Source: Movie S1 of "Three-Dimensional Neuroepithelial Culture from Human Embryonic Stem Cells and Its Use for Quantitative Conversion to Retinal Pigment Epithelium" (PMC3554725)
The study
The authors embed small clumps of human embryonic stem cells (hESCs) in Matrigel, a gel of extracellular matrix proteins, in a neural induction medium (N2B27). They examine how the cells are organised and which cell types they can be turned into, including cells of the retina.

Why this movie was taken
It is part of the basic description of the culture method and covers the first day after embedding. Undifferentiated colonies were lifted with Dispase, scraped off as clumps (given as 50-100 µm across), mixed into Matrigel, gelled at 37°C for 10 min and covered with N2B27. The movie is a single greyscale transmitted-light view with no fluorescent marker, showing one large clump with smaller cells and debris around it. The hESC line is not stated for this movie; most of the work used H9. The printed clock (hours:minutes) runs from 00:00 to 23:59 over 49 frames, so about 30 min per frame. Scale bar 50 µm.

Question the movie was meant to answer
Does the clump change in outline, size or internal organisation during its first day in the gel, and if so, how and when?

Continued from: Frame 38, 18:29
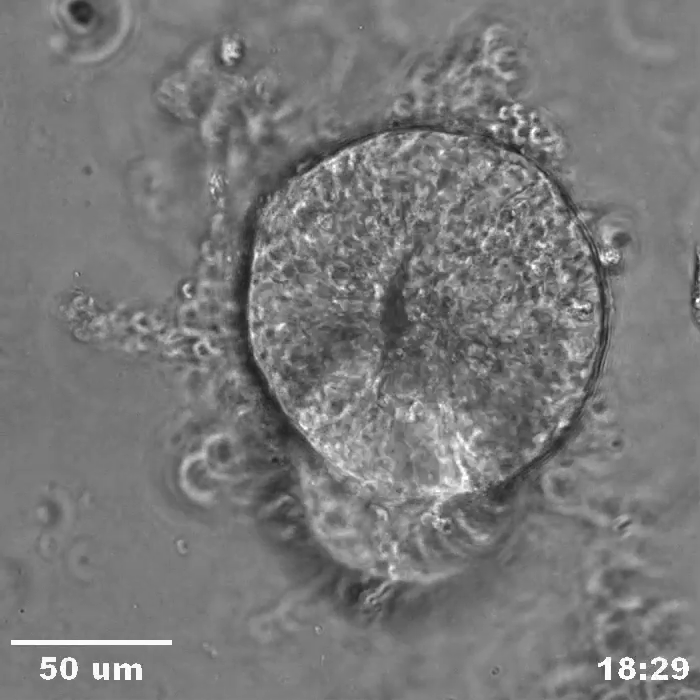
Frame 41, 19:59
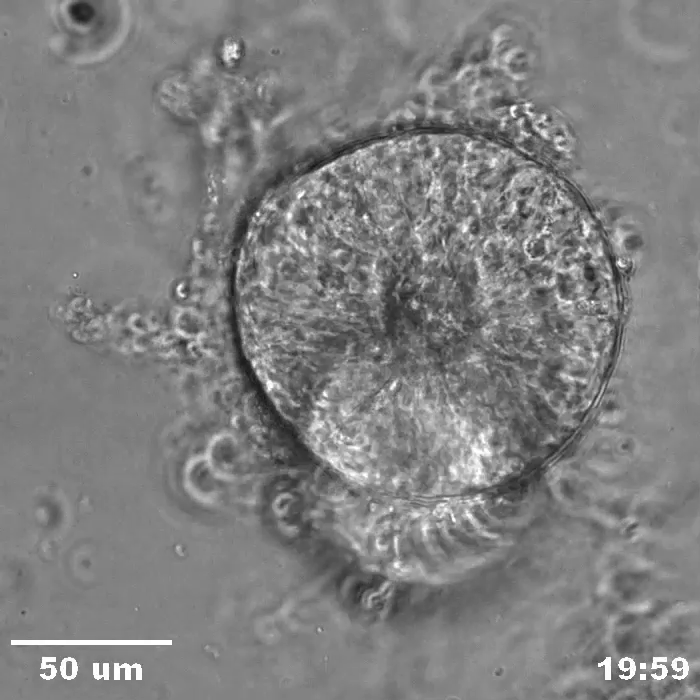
The cells are lining up around a common centre over most of the clump, while the whole body expands. By 19:59 elongated profiles run inward along the left and right flanks and, for the first time clearly, up from the lower half, giving the wheel-like layout expected of lengthened cells with bases at the gel and apices inward. Refractile granules and dark rounded bodies scatter through the wall below the shoulder cap; they are probably dying cells, though some could be dividing, and they lie away from the centre.

The dark wedge did not go on opening. By 18:59 it had given way to separate dark patches around a granular core, and it is now a short dark strip beside a mottled zone, together about 30 µm across. My lumen-opening reading is therefore unconfirmed; this zone could be crowded apices, or a narrow, folded lumen crossing focus.

The clump widens from about 110 to 119 µm at a nearly steady 114 µm length, fastest in the last half hour. Excluded bodies touching both flanks shift outward while more distant debris beyond one flank stays put, so the sideways expansion is probably real. Growth is likely, but flattening or fluid uptake could contribute.

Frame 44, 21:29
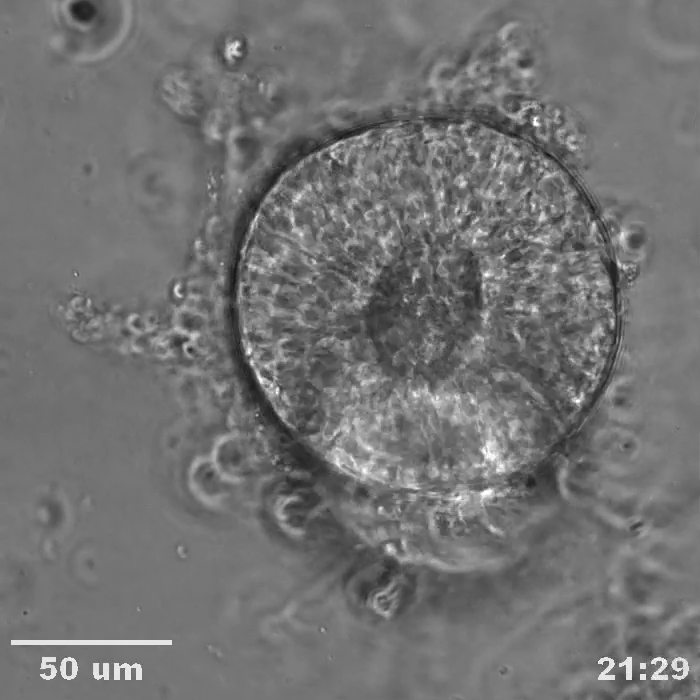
The cells now enclose a distinct central compartment, the best evidence so far that the clump is becoming a cyst with a lumen. The mottled core is still diffuse at 20:29. By 21:00 it has a sharp edge, cleanest on its right side, and by 21:29 it is a rounded, darker area about 36 by 40 µm. Elongated cells radiate around most of it, in a wall roughly 40 µm thick at the flanks. Facing apices probably separate as fluid and apical membrane are added, turning the seam into a cavity. This revives the lumen reading I had left unconfirmed. The mottling inside could be apical surfaces above or below focus, or shed debris, so a solid core or a favourable focal plane remains possible.

The clump stays near 120 by 117 µm, so its widening has paused and any opening needs no outer expansion. Its angular upper flank has rounded, as surface tension would favour. The overlapping body below still obscures the lower wall.

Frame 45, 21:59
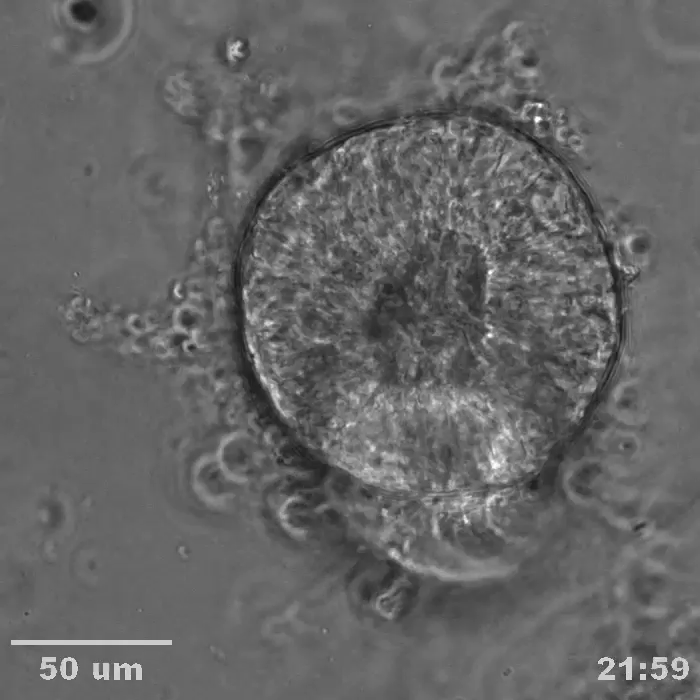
The cells keep a shared inner boundary, but the space it encloses looks less like one open cavity than I suggested at 21:29. The boundary's right side stays in the same place as a sharp, beaded line about 30 µm long, and fine, elongated profiles meet it nearly at right angles. That fits apices of lengthened cells aligned along a common surface, the beads perhaps being apical junctions or trapped debris. The left side has become diffuse, and the uniform dark area is now two darker patches about 25 µm apart with streaked tissue between them. A folded or branching lumen crossing the focal plane would look like this, as would cell surfaces just above or below an open one; focus has shifted slightly.

Radial profiles are finer and now also clear beneath the upper right border, so order in the wall is probably still improving. The clump stays near 120 by 118 µm, though its upper left flank has flattened slightly.

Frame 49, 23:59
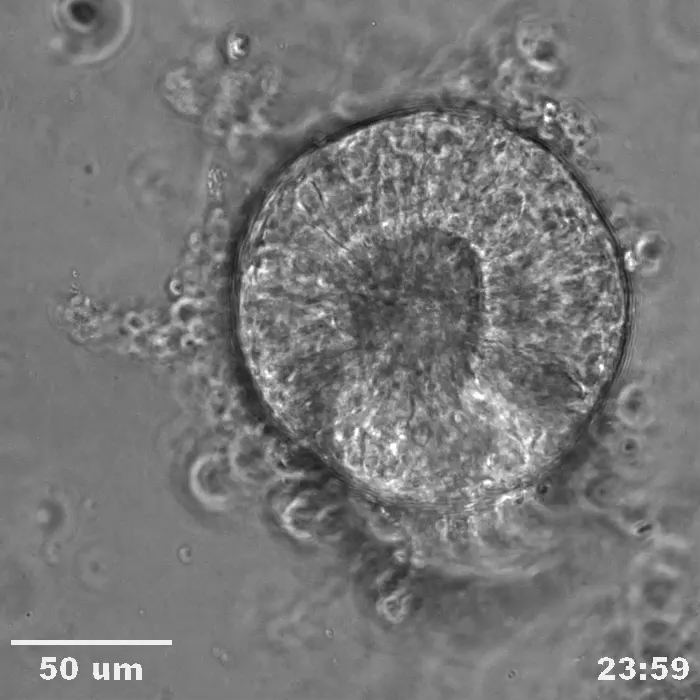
The cells now hold a stable and enlarging shared centre, completing the change from a disordered clump to a cyst-like epithelium within a day. The dark core regains a rounded outline by 22:29 and stays recognisable in every later frame, ending about 42 by 45-50 µm. Its dark area grows from roughly 1,100 µm² at 22:29 to 1,400 µm² at 23:59, a gain of about 30%, mostly toward the lower pole, which is what a filling lumen would do; contrast and focus could account for part of it. This persistence makes the two separate patches at 21:59 look like a passing focal view. Elongated cells form a wall roughly 35-45 µm thick and meet the core's crisp upper and right edge nearly at right angles, as expected of apices lining a lumen. The core remains textured, however, so a fluid-filled cavity is probable but unproven, as apical surfaces out of focus or debris could fill the view. Its lower edge is still blurred, although streaks now fan from it toward the lower pole.

The clump expands slightly, to about 121 by 123 µm, and its flattened upper left flank rounds again, consistent with slow growth. Rounding therefore led, over about nine to ten hours; lasting radial order emerged near 08:00, during its last stage, and the seam and core followed. Neural identity cannot be read without markers.

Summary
The clump behaves as a cohesive epithelium that first minimises its surface and then organises around one centre. At 00:00 it is an irregular, disordered mass of about 115 by 165 µm. By about 10:00 it has rounded to about 102 by 105 µm, probably because cadherin adhesion and cortical tension pull exposed surfaces in while cells change neighbours. Rounded, probably damaged cells stay outside the border.

Faint but lasting radial alignment begins near 08:00, as the last rounding is finishing. From 13:59 to 18:29 a dark internal seam comes and goes with focus, probably where cell apices meet; the view sharpened as it appeared, so it may have formed earlier. Matrix at the outside probably sets the basal side: in mouse embryonic stem cells and epiblast, matrix sensed through integrins orients cells into a rosette that then opens a lumen [PMC3991392]. By 19:59 elongated cells point inward around most of the clump. A rounded core appears by 21:29, looks divided at 21:59, then persists and enlarges to about 42 by 45-50 µm at 23:59. The clump has meanwhile enlarged to about 121 by 123 µm.

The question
Yes: the clump changes in outline, size and internal organisation, in a clear order with some overlap. Rounding fills roughly the first nine to ten hours (00:00, 05:29, 09:59). Projected size falls until then and rises after about 11:00, most clearly after 18:59. Radial order starts weakly near 08:00, gains a visible central seam from 13:59 (clear at 17:29 and 18:29), and becomes a wall of elongated cells around a core at 21:29 and from 22:29 to 23:59.

The movie answers clearly for outline and sequence, but only partly for mechanism and for the exact onset of the seam. One plane without markers cannot prove an open lumen, apical-basal polarity or neural identity, and an overlapping body obscures the lower wall.

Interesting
1. One centre seems to form in a large, torn clump, through a seam and without visible mass death in the core; the refractile, probably dying cells seen near 19:59 lie in the wall. This suggests apices meeting and separating (hollowing) more than central cells dying, as in mouse epiblast, where blocking apoptosis does not stop the cavity forming [PMC3991392]. Dissociated human pluripotent cells between layers of dilute Matrigel show cavities by 48 h [PMC4620584]; starting from an epithelial clump may be faster. Moderately sure; hidden death or other lumens are possible. Test with live ZO-1 or podocalyxin reporters and a caspase dye, in three dimensions, with caspase inhibition.

2. The wall appears to grow more than the core opens. If the clump is spherical, its volume rises roughly 1.6-fold after 10:00, and the core accounts for only about an eighth of that gain. The balance may shift late: from 21:29 to 23:59 the dark core's area rises by about half while the clump's outline area rises by about 5%. Growth and division would explain the early gain and fluid entry the late one; flattening, swelling or focus could contribute. Low to moderate confidence. Test by volumetric imaging with a nuclear reporter, blocked proliferation and blocked ion transport.

3. Between 05:29 and 12:29 the clump's centre shifts by about 20 µm, and everything in the gel moves the same way by graded amounts: about 4-7 µm for debris on the side it leaves and 9-16 µm for objects on the side it approaches. The clump also leaves behind what looks like a cup-shaped cavity. Gel deformation or creep, with some stage drift, is likelier than active migration. Low confidence. Test with beads in the gel and myosin inhibition.

